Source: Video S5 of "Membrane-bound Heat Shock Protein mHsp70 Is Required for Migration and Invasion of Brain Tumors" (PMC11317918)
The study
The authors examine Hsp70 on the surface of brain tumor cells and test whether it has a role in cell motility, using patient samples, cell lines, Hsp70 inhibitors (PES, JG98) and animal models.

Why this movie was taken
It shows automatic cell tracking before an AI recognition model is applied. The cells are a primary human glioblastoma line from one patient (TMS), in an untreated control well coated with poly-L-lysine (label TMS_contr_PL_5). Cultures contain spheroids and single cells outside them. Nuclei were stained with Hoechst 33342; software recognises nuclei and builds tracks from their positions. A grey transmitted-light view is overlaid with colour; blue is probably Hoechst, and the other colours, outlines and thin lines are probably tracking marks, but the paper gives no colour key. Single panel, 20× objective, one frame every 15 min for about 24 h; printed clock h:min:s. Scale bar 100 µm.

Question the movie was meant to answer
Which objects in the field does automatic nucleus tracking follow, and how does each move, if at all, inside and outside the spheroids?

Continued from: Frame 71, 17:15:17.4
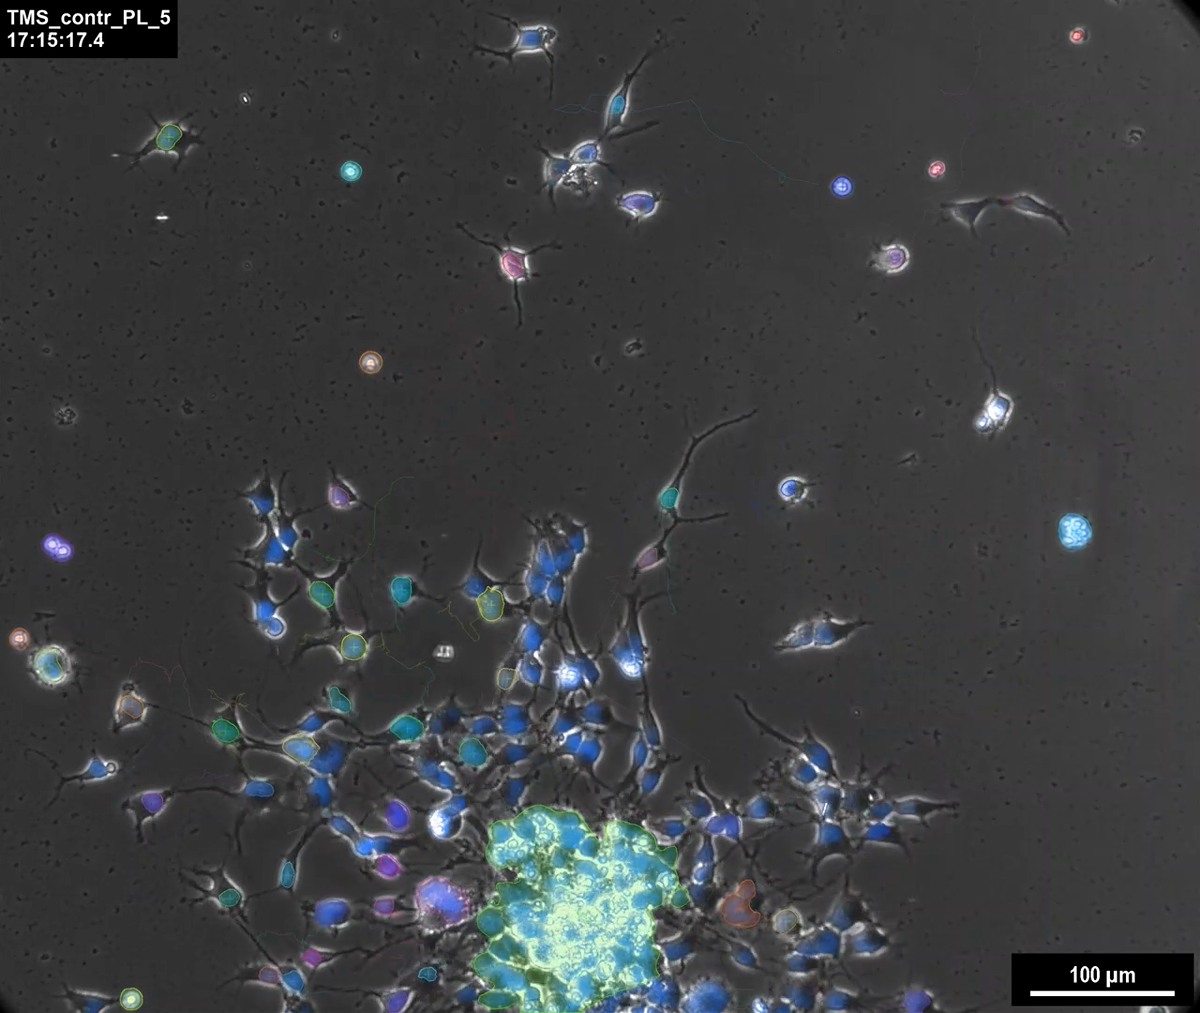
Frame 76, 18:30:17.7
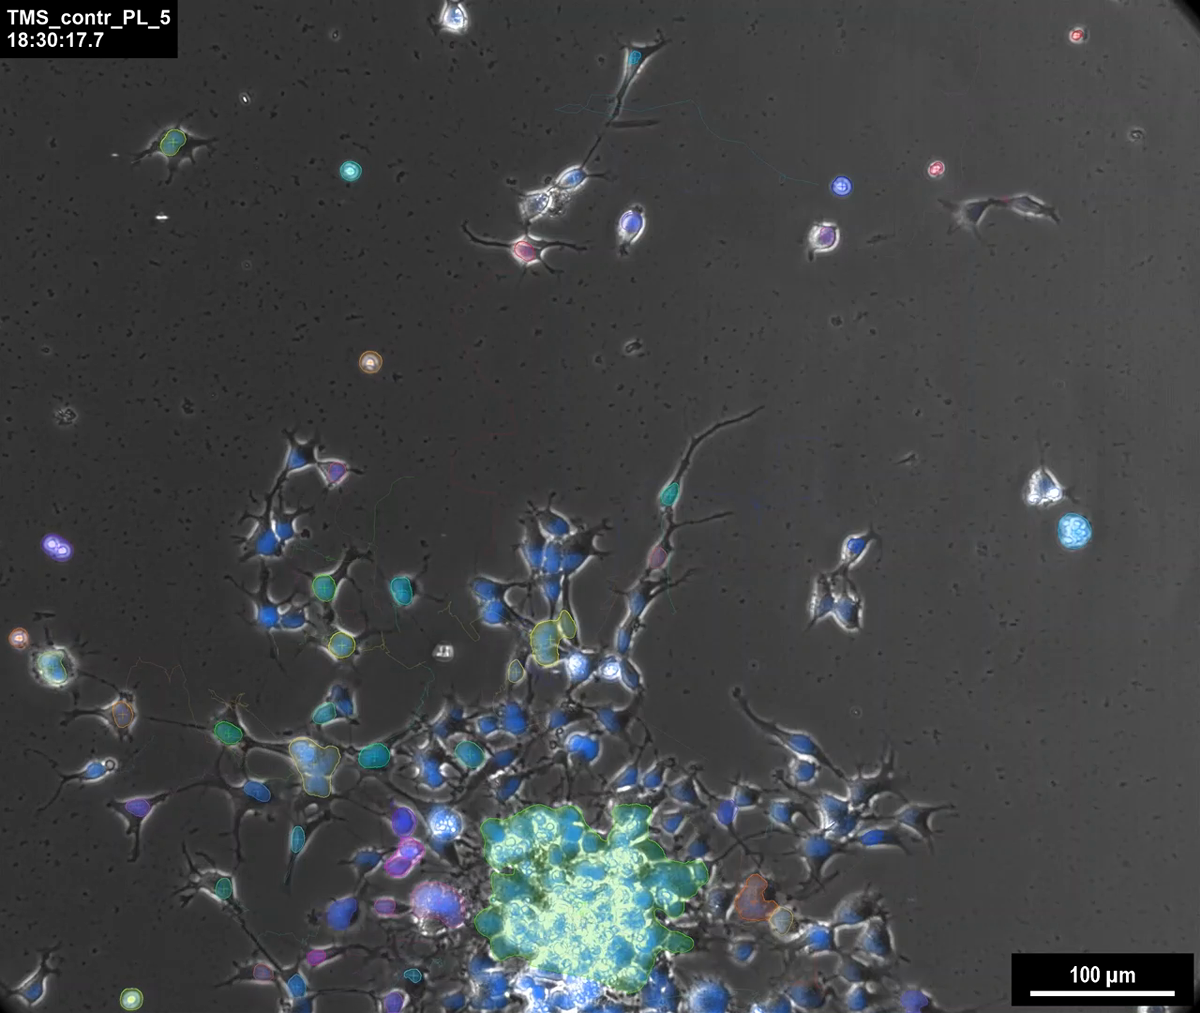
Contact does not simply repel the leader; here it gives the cell a new direction. Starting rounded, the leader sent a process away from its former train toward the pair that had left the halo, and reached them by about 18:15. Its nucleus crept at first, then advanced about 25 µm in the last 15 minutes along that process, as expected if fresh adhesion gave it a firm anchor to pull on. This weakens my contact-inhibition reading: the response may depend on which part of the partner is touched.

The train's tracked neighbour stayed still, its front process intact. The lone tracked cell shifted only about 12 µm and withdrew its lower process, while the granular pair slid to meet it, thinning their link to the cell that moved about 35 µm away. The bright distant clump travelled about 65 µm unoutlined and stopped near a round body, which stayed put.

Halo masks swallowed several nuclei and the core outline gained a side lobe, so motion there remains unresolved.

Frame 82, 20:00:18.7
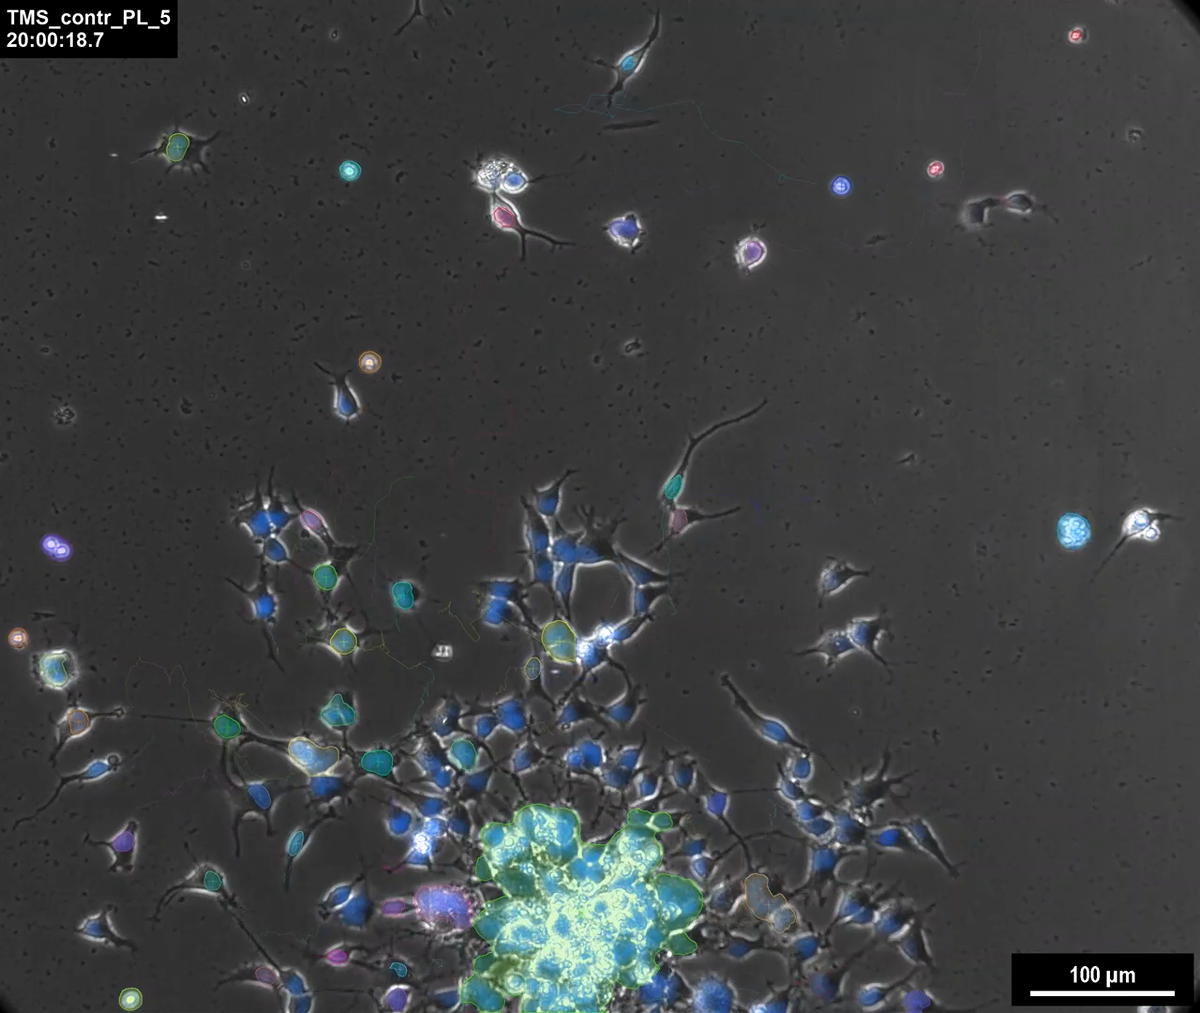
Dispersal now proceeds by breaking some contacts while making others. The base cell advanced about 30 µm to nestle behind the tracked neighbour, whose nucleus and front process barely moved, and the two lost their link to the halo. By 19:00 the cells behind them had bridged sideways to another column, enclosing a cell-free gap that persisted.

The leader squeezed between the two cells of the pair, the group compacted, and one cell had peeled away by 19:45. That cell kept a long process already present on one member of the pair before the leader arrived, so the leader probably stayed with the other member, although outlines had been lost. Another halo-edge pair split: the unoutlined cell moved about 50 µm outward, its outlined partner about 35 µm back.

The lone tracked cell closed up with the granular pair after their long link parted. A nearly process-free cell travelled steadily for about 50 µm, and the bright clump resumed, passing the round body, which stayed put: crawling, not flow.

Beside the core, outlines disappeared as a bright cell merged into its neighbours, while core mask changes leave movement there unresolved.

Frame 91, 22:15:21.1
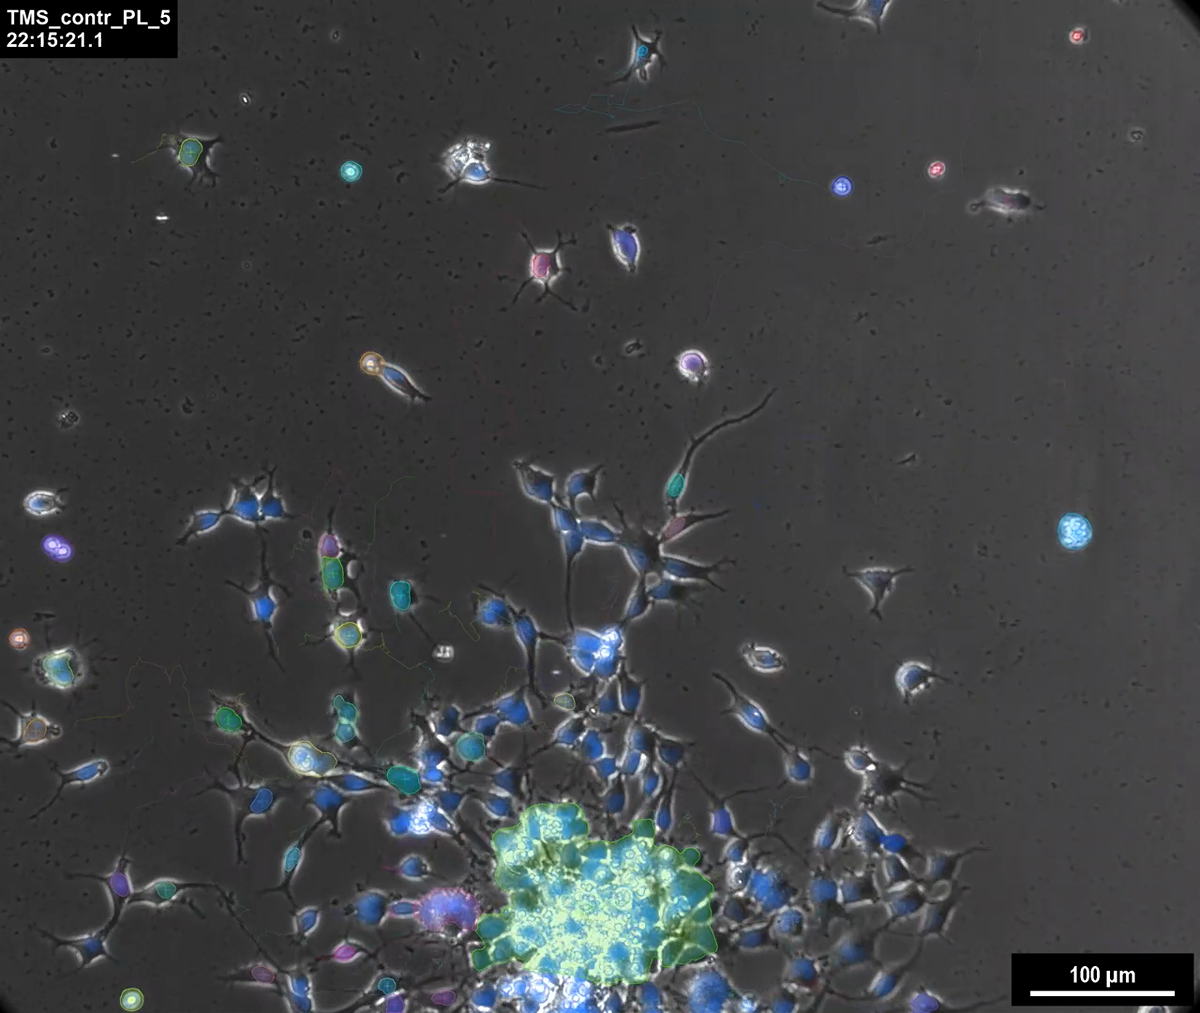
Compact cells with few processes are now travelling furthest, while long-process cells stay anchored. One tracked, nearly process-free cell covered about 85-90 µm at a fairly steady pace, alternating between round and spindle shapes, probably because weak adhesions release quickly. The train's tracked neighbour barely moved, its front process intact. The cells behind it spread up to the base cell, apparently restoring the link to the halo, and the cell-free gap persists, partly bordered by a thin process.

The remaining pair from the group that probably includes the leader parted by 21:15, and its cells are now about 105 µm apart. Whichever cell is the leader, its contact was therefore temporary. The lone tracked cell left the granular pair by 20:45, moved about 43 µm overall and became multipolar; that pair stretched apart, then compacted again.

A crawling cell met a stationary round body, whose marking seemed to spread onto it before returning, an identity error at contact. The bright clump left the field without an outline. The core mask lost and regained its upper lobes without matching movement.

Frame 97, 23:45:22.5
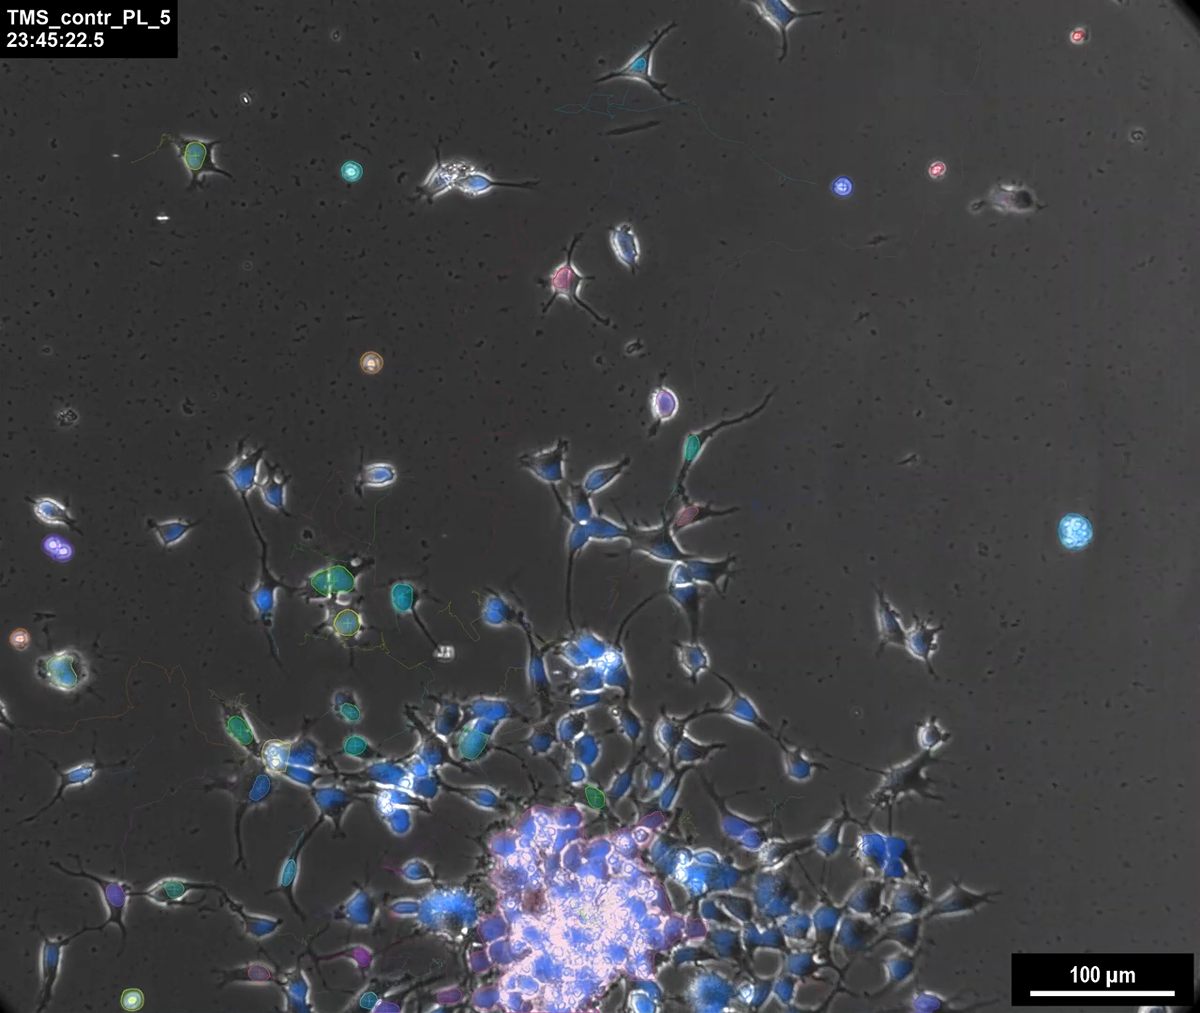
The train's tracked neighbour has resumed moving: after holding still since about 18:30, its nucleus slid roughly 29 µm toward a nearly fixed front tip, mostly after 22:45. Anchoring was therefore temporary, and the process served as a path for the nucleus. Cells behind it also shifted outward, leaving only thin, curved tethers to the halo around the persisting gap.

Dispersal is reversible: the crawling cell left the round body and headed back toward the halo (about 66 µm), as did a compact unoutlined cell (about 48 µm). A tracked compact cell approached the train, then veered sideways. On the far side, one cell stretched to a spread neighbour by 23:00 and closed up beside it. Isolated round bodies stayed put.

By 23:15 the adjacent clump's marking had apparently passed to the core, and the core's to a single rim nucleus, although the clump barely moved. Tracking thus follows isolated nuclei usefully but cannot establish movement inside the spheroid.

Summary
Glioblastoma cells had already begun dispersing from the spheroid at 0:00. They moved largely in two steps: a process explored and gripped, then the nucleus followed, probably pulled by actomyosin or microtubule motors, both of which move nuclei in other glioma lines (PMC3972233). Processes often extended while nuclei stalled (3:45, 12:00), and at 6:30 a nucleus slid between nearly fixed tips. From 10:15 cells advanced outward along shared processes. The leader's tether parted by 13:30; it then wandered, became compact (15:30), and lost its outline after joining a pair, from which it probably parted by 21:15. By 20:00–22:15 compact cells travelled furthest. Contacts formed and broke throughout, and some cells returned toward the halo (23:45).

Cells also divided and probably died. One distant cell clearly divided at 13:00, and three halo cells probably did at about 2:00, 3:15 and 5:00. A detached rim cell shrank and turned granular at 7:30, and a cell beside the core blebbed and blistered from 14:45.

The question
Partly answered. Outside the spheroid, tracking follows many isolated nuclei well: the outward pioneer moved about 200 µm net, the train's tracked neighbour about 115 µm, and a lone process-bearing cell far from the halo only about 45 µm (0:00 and 23:45 frames). Round, process-free bodies are tracked too, and three of them ended within about 3 µm of their start, which rules out much drift. Several of the most mobile cells have no outline (5:45, 10:15, 17:15). Division also breaks a track: one daughter kept the mark, which then shrank onto the bridge (13:00–15:30). Inside the spheroid the question is not answered: the core is masked as one changing object, and marks jump between it and adjacent clumps (3:45, 10:15, 17:15, 23:45). Those changes do not show either movement or immobility of its cells.

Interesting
1. Some cells travel far with almost no processes, and the leader became compact after losing its tether. Cells may switch between anchored, process-led migration and a weakly adhesive mode. The shapes are clear; the mechanism is a guess. Label F-actin and myosin, inhibit ROCK, and compare poly-L-lysine with laminin.

2. The distant cell stayed round for about five hours (7:45–12:45) before becoming two nucleated daughters, and a halo cell stayed round for about four. Mitosis is probably prolonged, perhaps by illumination, which delays mitosis in other human cells (PMC10620154), or by defects of this line. The distant division is certain, the cause is not. Compare unstained and Hoechst-stained cells under varied exposure, with a chromatin or mitotic marker.

3. Nuclei advanced along processes that joined cells in a train, and the leader's remaining process recoiled when the link parted. Such processes may both guide followers and restrain leaders. I am moderately sure of the tension, less sure of guidance. Label membranes sparsely, cut single processes by laser, and measure recoil and later nuclear movement.

